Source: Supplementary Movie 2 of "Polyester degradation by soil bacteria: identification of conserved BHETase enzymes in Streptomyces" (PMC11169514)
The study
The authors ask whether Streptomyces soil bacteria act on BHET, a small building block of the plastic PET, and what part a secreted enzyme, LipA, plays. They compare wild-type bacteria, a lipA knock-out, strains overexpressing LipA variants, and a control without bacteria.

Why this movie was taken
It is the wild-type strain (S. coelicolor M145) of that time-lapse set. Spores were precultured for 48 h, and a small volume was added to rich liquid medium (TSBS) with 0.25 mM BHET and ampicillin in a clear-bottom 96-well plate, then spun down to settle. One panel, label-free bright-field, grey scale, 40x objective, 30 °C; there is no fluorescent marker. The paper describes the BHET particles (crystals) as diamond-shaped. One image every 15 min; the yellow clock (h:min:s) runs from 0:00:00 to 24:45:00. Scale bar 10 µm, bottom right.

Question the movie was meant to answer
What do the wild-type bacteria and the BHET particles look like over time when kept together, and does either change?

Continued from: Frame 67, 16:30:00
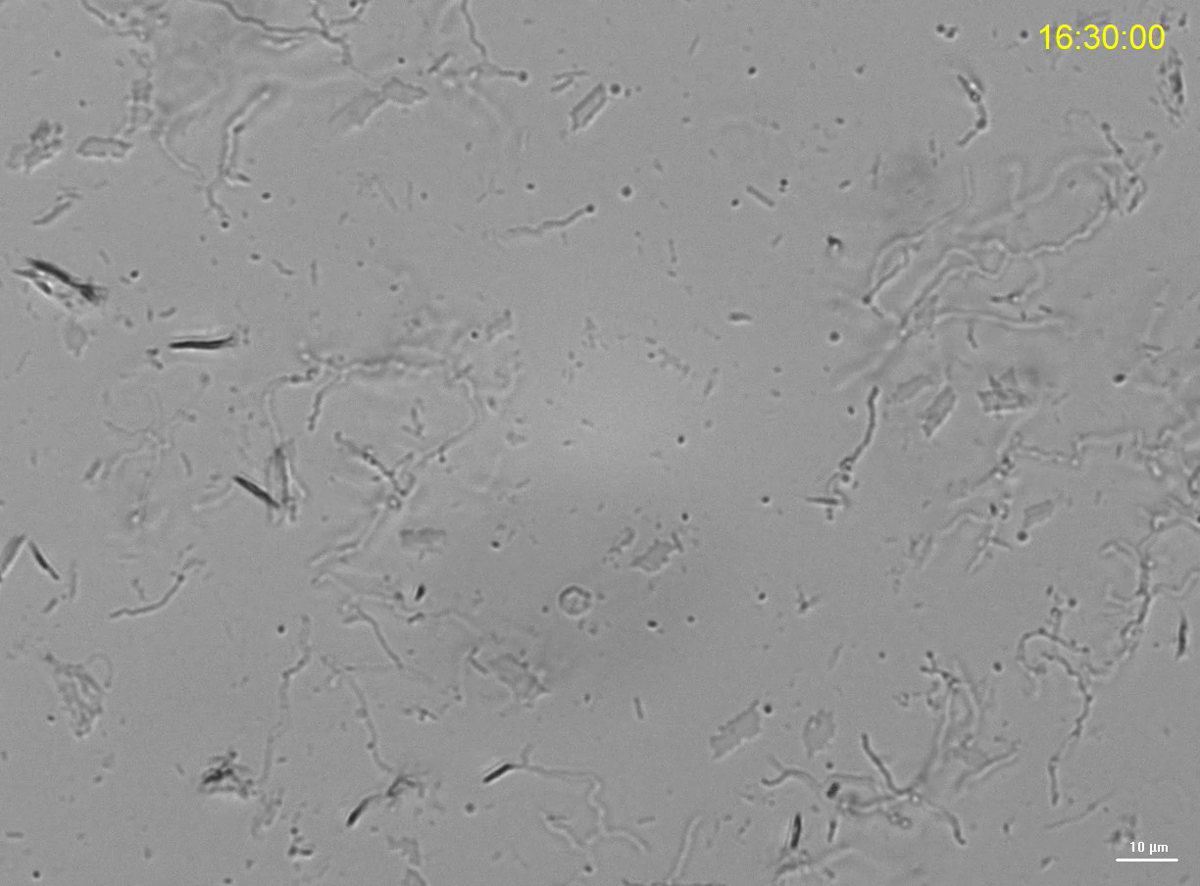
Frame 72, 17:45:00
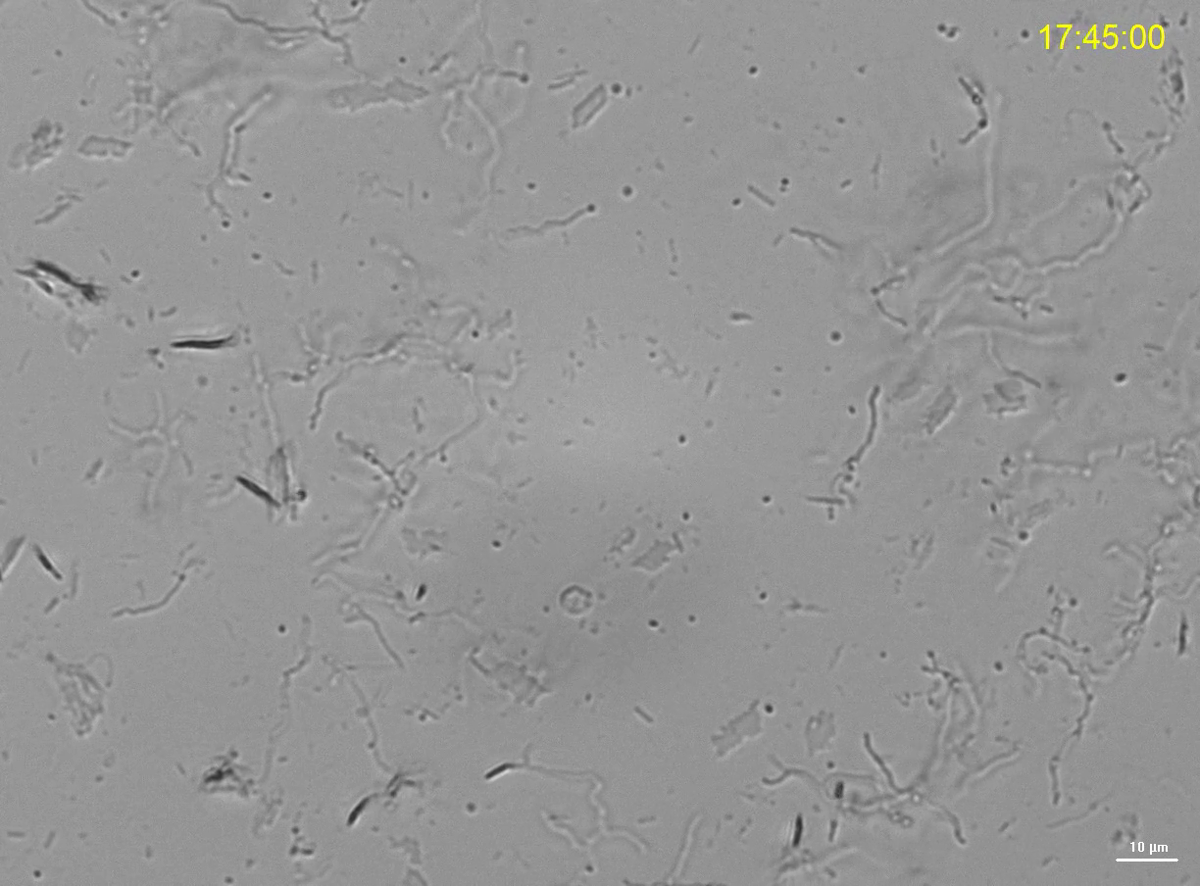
The large right-hand mycelium is extending actively at its tips. One branch lengthens steadily by roughly 10 µm, about 8 µm per hour, reaching the crossed BHET plates by about 17:30 and continuing along their edge. Such steady advance fits tip growth, and again the crystal does not stop it. A second arm rises toward the hypha above it, gaining a similar apparent length while drifting sideways, so part of that gain may be movement.

Slippage continues too: the loop on the mycelium's left side opens by 17:15, and the hypha beside the upright plate at left has changed from curved to straight. A long filament below the upper edge, at first only a diffuse band above the floor, moves partly into focus in the last step, so it is not new growth. One of the paired plates below the upper edge swings round by 17:15 without breaking up.

BHET keeps eroding. The small plate below the crossed ones stays in place but narrows and fades to a ragged outline, although the hyphae beside it move out of focus. The crossed plates lose their upper corner before or as the new branch arrives, and isolated plates are now about 40% smaller than early on. The central granule row persists without re-forming a rod, which supports breakup, though not its cause.

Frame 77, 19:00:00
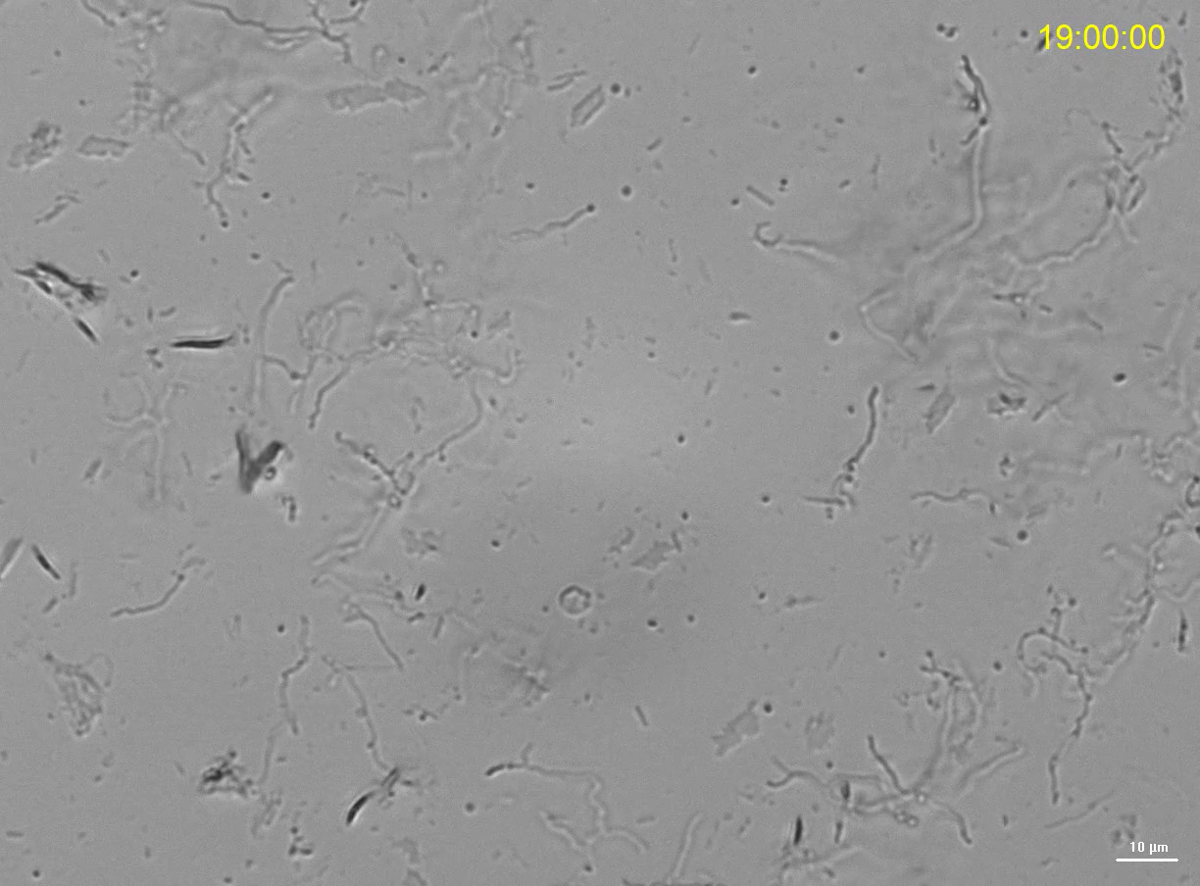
The mycelium is still elongating at its tips, and its movement now seems to shift crystals. At left, the hypha rising from the two BHET crystals advances roughly 8–10 µm in 75 min, although its last gain includes a bend. Between 18:45 and 19:00 both crystals jump together into a V, a few micrometres higher. They were probably linked by hyphae, and built-up tension may have released suddenly; such abrupt reorientation is not digestion. Nearby, the centre-left mycelium extends curved arms into loops.

On the large right-hand mycelium, the leftward arm advances about 5 µm, then curls into a hook. Its rising arm drifts sideways to line up with the hypha above, perhaps only overlapping it.

BHET is being lost alongside this movement. A faint plate at far left becomes a dark bar, fitting tilting, and the ragged plate below centre becomes a hazy clump, which may be displacement. But isolated plates at lower right, lying still and in focus, are down to about half their early area, and the crossed plates are smaller and more granular. Several plates therefore persist only as remnants. The loss is real; its cause, secreted enzyme or unaided dissolution, is not shown here.

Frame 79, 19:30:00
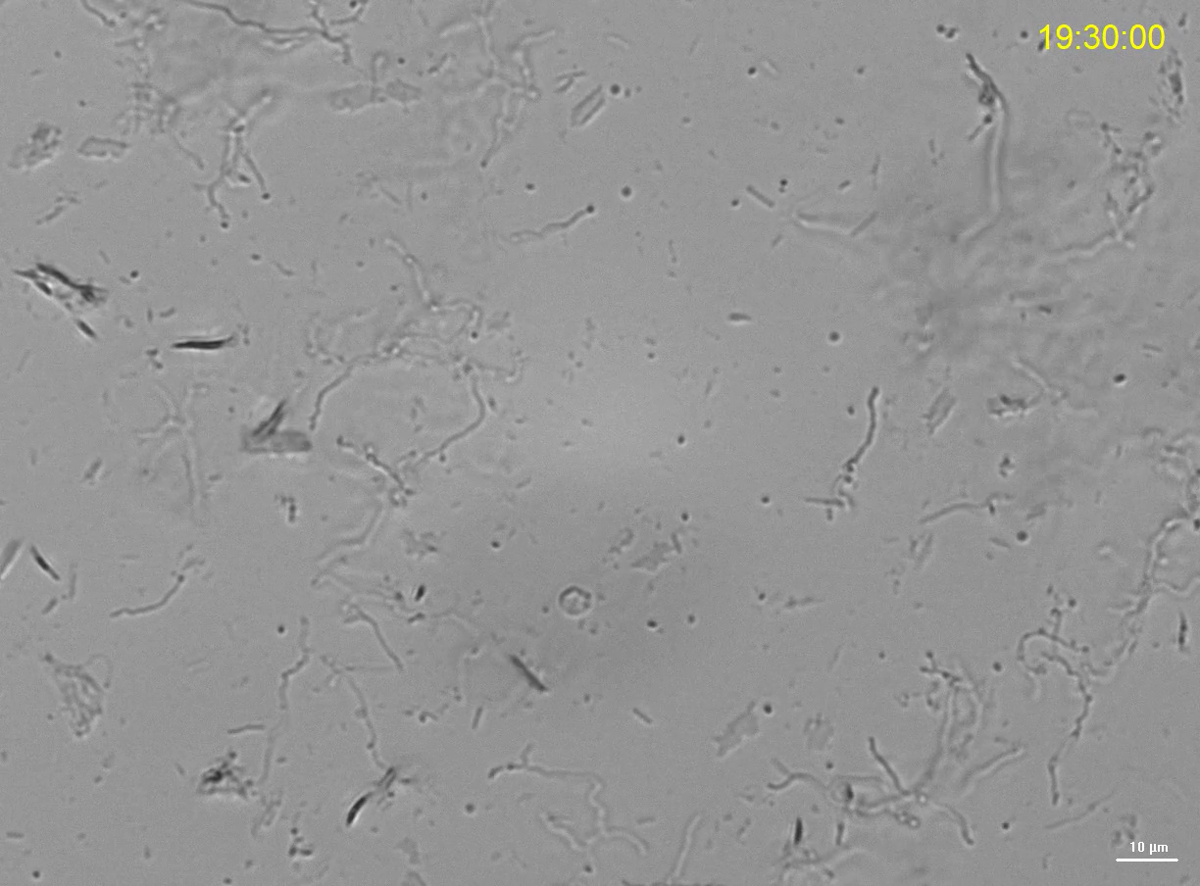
The mycelium is mainly rearranging, mostly between 19:15 and 19:30. On the right, the large mycelium's loop collapses into a tangle, its hooked arm is replaced by a straighter segment and its centre leaves focus. In the same step, at left, the hypha rising from the BHET crystals disappears and the star-shaped mycelium shifts about 4 µm, while many well-settled hyphae and crystals stay put. Such synchrony suggests that liquid motion or a small jolt moved loosely held mycelia, perhaps adding to growth-built tension.

The V-shaped crystal pair topples as its hypha is lost, one member now lying as a flat plate about 11 µm long. This fits mechanical linkage and shows substantial BHET remaining after prolonged contact. The hazy clump below centre gives way to a sharp 8–9 µm rod by 19:15, probably the same crystal on edge, so this one has not gone; but an edge-on view cannot show whether its face is eroded. Isolated plates that stay flat remain at about half their early area, and the crossed plates stay granular, so slow erosion continues through the rearrangement.

Growth is modest: an upper-left branch gains perhaps 4 µm.

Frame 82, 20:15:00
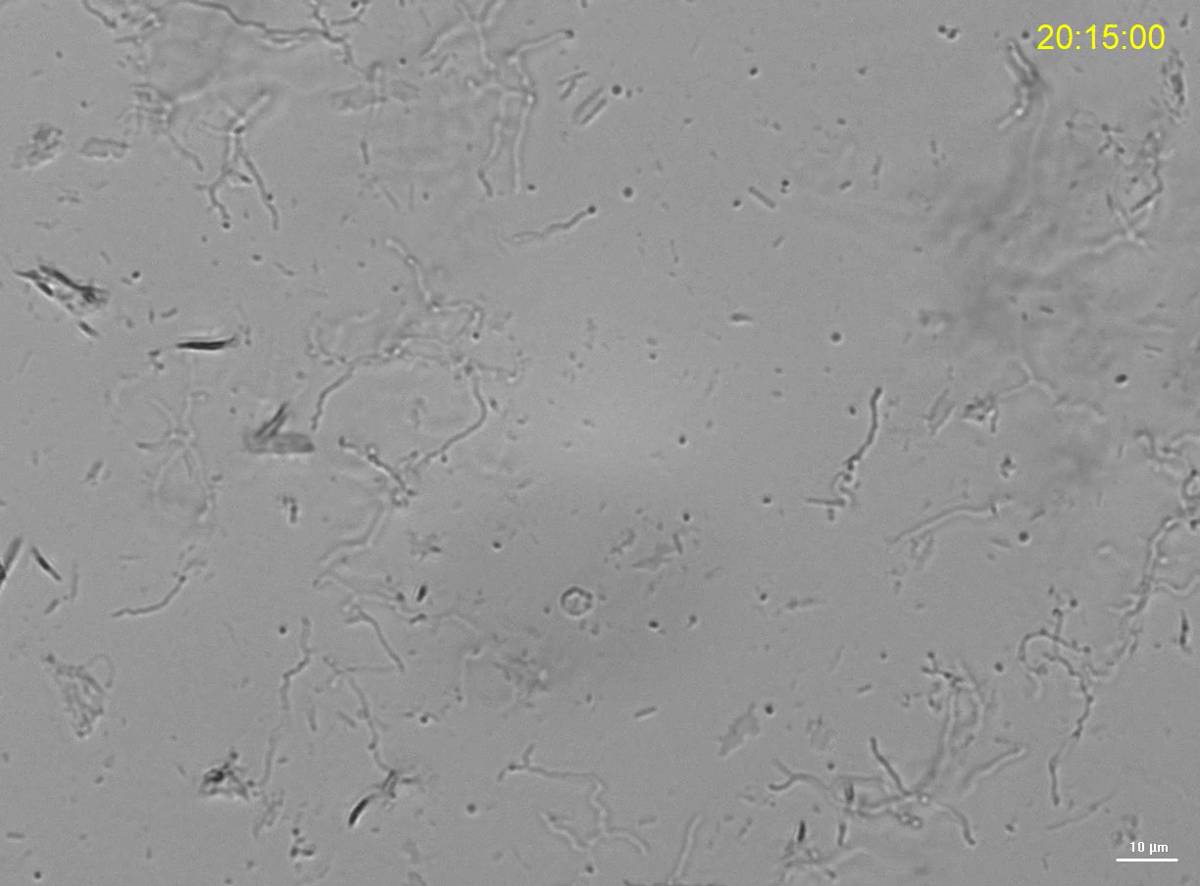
The mycelium is still growing at its tips. In the upper left, a branch gains roughly 5 µm in 45 min, and on the right a hypha below the crossed BHET plates lengthens by about the same, though it also shifts slightly. Both suggest about 6–7 µm per hour, so the last jolt did not halt extension. The upper-centre mycelium gains longer-looking arms mostly between 19:45 and 20:00, probably partly by movement.

In that same step the large right-hand mycelium's upright hypha fades and its leftward segment vanishes, probably by leaving focus. The crossed plates shift about 5 µm with the hypha attached to them and change shape, supporting mechanical linkage rather than digestion for that sudden change.

Below centre, the sharp rod becomes a hazy, granular patch by 19:45 and stays so. It is probably one crystal turning flat, and its face is not the smooth plate it once was, which fits erosion, although nothing identifies enzymatic attack. The two isolated plates above the lower-right mycelium keep shrinking where they lie, to roughly a third to a half of their early area. The toppled crystal pair at left is essentially unchanged.

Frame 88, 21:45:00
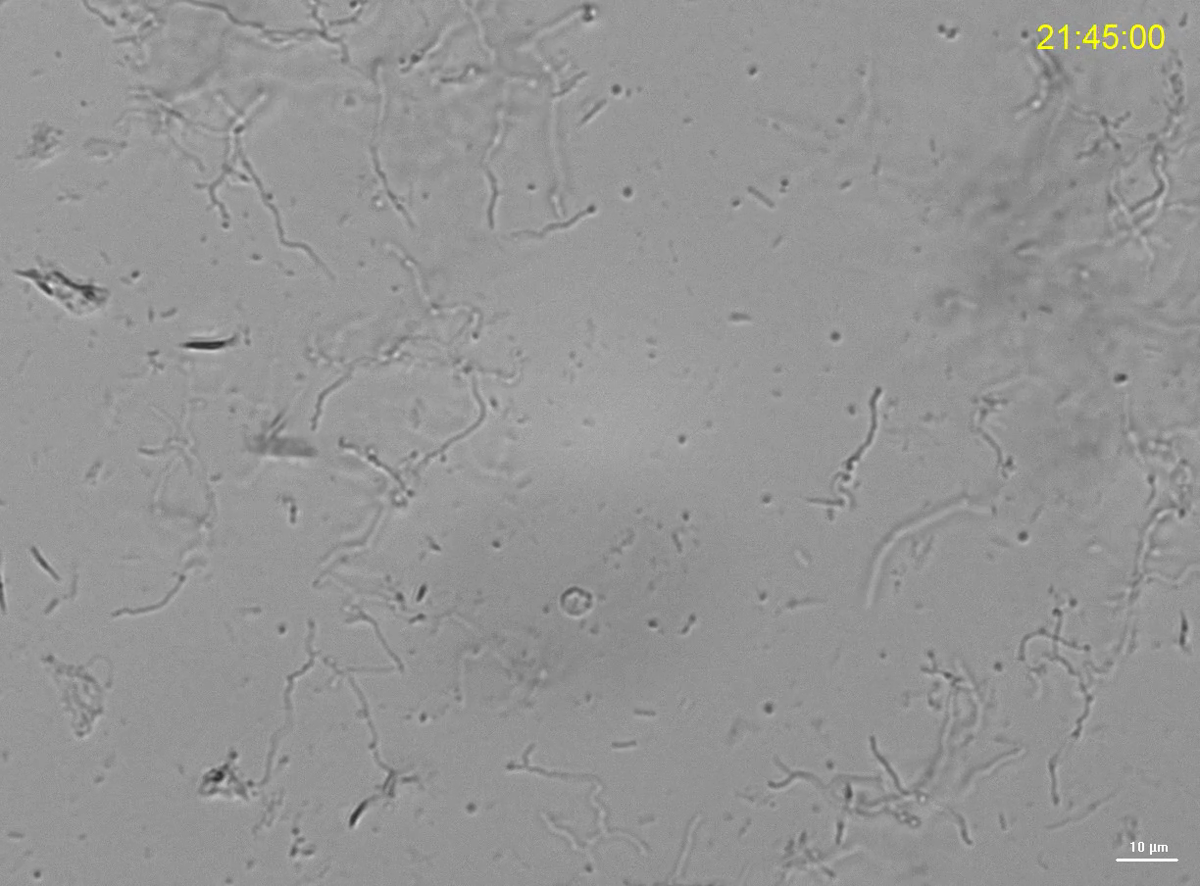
BHET erosion now reaches its end point at several sites, and faster than before, while the mycelium keeps growing. The flat plate beside the crossed ones fades in place, breaking into dashes by about 21:00 and becoming nearly invisible by 21:45. The two isolated plates above the lower-right mycelium fall from roughly 35–45% to 10–20% of their early area, a granular plate at upper left shrinks, and a paired bar near the upper-centre mycelium thins. Nearby hyphae stay sharp, so refocusing is not the cause. Plates that have been thinning as well as shrinking would vanish quickly once little thickness is left, which probably explains the apparent acceleration; more secreted enzyme from the larger mycelium is another possibility. Some lost plates lie away from visible hyphae, which would fit BHET dissolving into the liquid, with or without secreted enzyme removing it there. Thicker dark crystals still stand out, but the horizontal one at left is also shortening, to about 9.5 µm.

Tip growth is brisk: an upper-left branch gains about 13 µm in 90 min, and the hypha below the crossed plates about 11 µm. From those plates, a new hypha grows down over roughly 45 min to a small particle.

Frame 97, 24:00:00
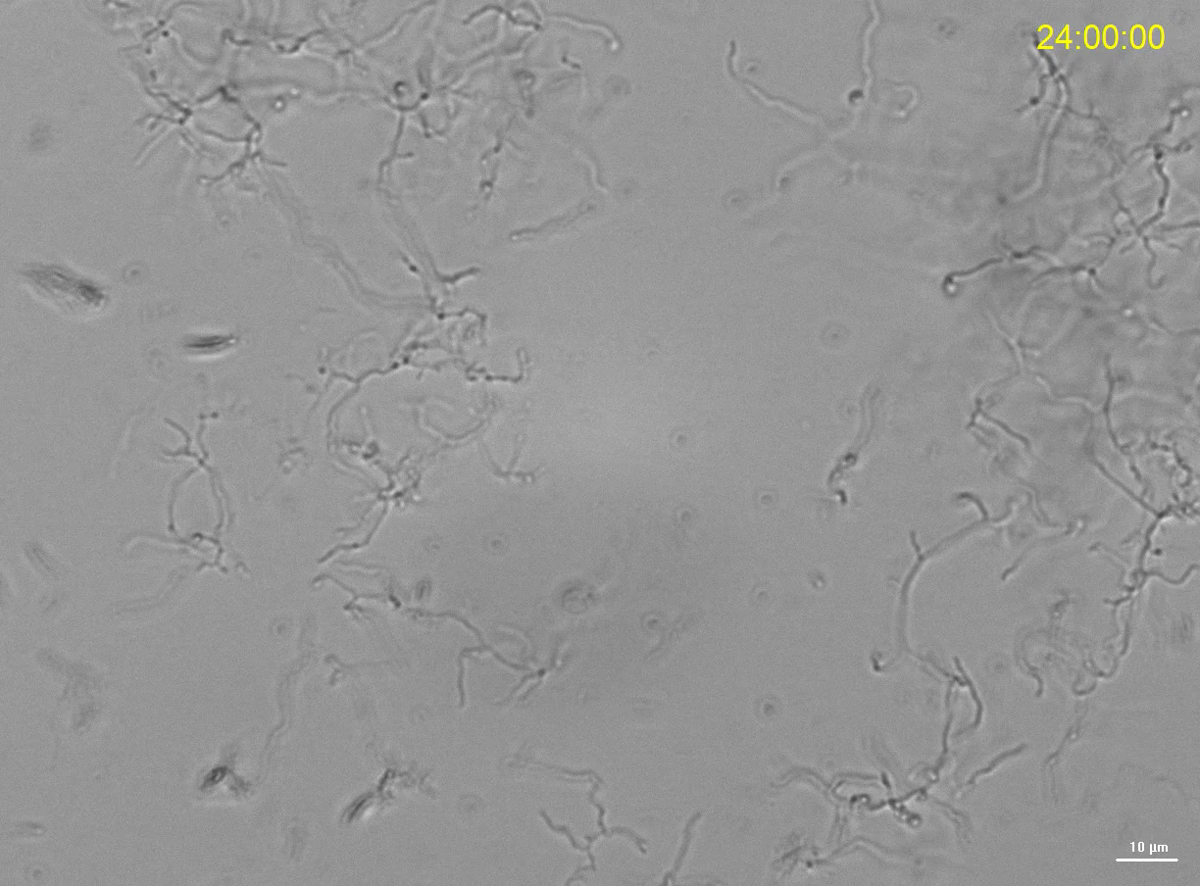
Tip growth is joining separate mycelia into a network, and it rises above the well floor. The long upper-left hypha advances about 18 µm (roughly 8 µm per hour) until it reaches the centre-left mycelium. Its neighbour arrives there too, bending and showing a fork at 24:00. The arched hypha on the right adds about 10 µm by 23:30. The sudden richness at 24:00 is mostly not growth: focus moves off the floor, blurring settled particles and sharpening hyphae that had looked faint, so biomass judged from the floor alone was underestimated.

BHET gives its clearest sign of loss. The crystal pair beside the centre-left mycelium first tips on edge by 22:30, then thins and shortens in place from about 10 to 6 µm by 23:30, before the focus shift. Adjacent hyphae and the thick crystal nearby stay sharp, favouring dissolution, though further tilt could contribute. Hyphae lie close, so locally secreted esterase is plausible, but unaided dissolution would look alike. The thickest crystals still persist.

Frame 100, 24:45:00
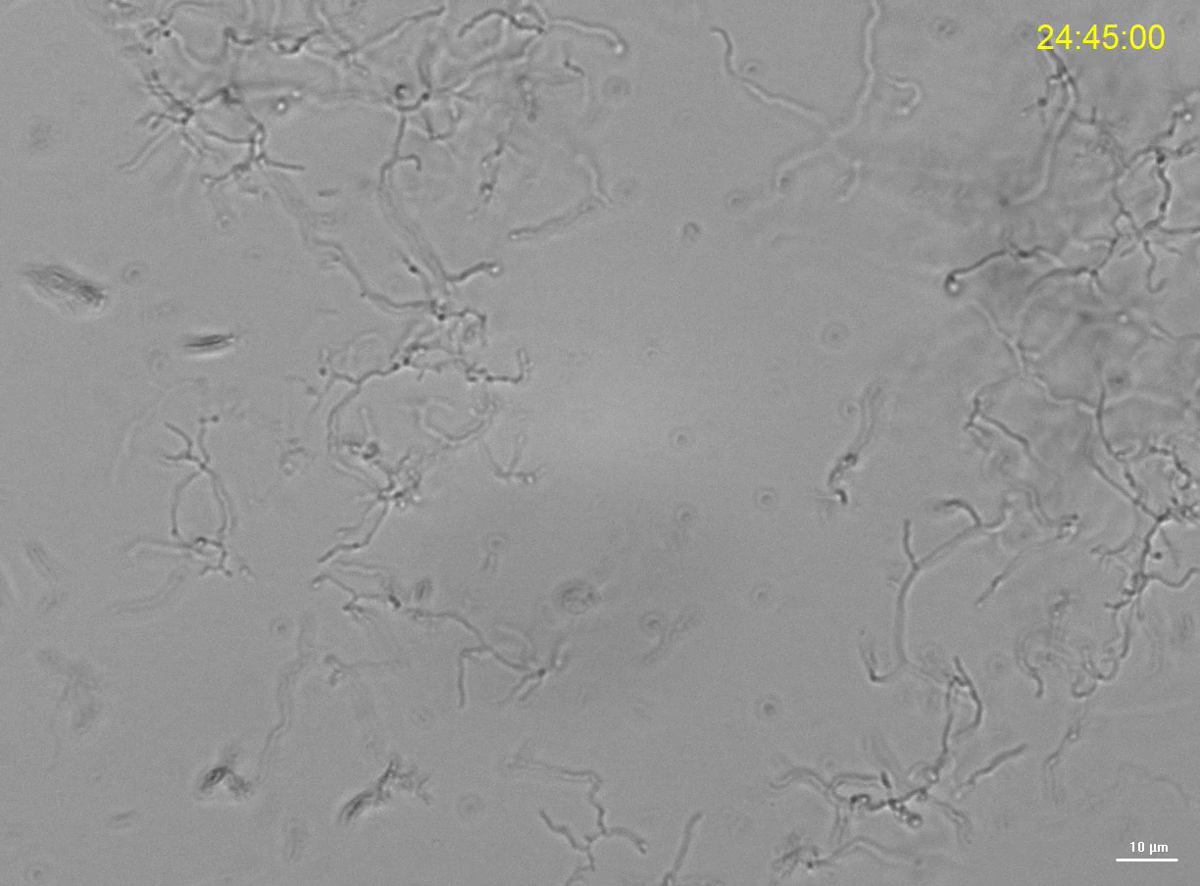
The mycelium is still growing at the end of the recording. Focus stays nearly constant, so these gains are clearer than at 24:00. The arched hypha on the right pushes its lower-left tip upward by about 5 µm in 45 min, and a hypha just beyond its right end gains about 6 µm, roughly 7–8 µm per hour. Upper-left and upper-centre tips add a further 2–4 µm. Older segments stay in place, as expected when wall synthesis is confined to tips. With many tips active and no general slowing, neither nutrients nor BHET breakdown products appear to limit growth yet.

BHET can hardly be judged in this interval, because the focus now lies above the floor where the crystals rest. The thick crystals at left are still there, though blurred, and no thin plate can be recognised. A few small particles drift.

Over the whole movie, mycelium expanded greatly and the thin BHET plates eroded in place until they were gone. The thick crystals remained but were not spared: the horizontal one at left went from about 13.5 to 9 µm before the focus shift. Whether LipA caused that loss needs the knock-out and cell-free wells.

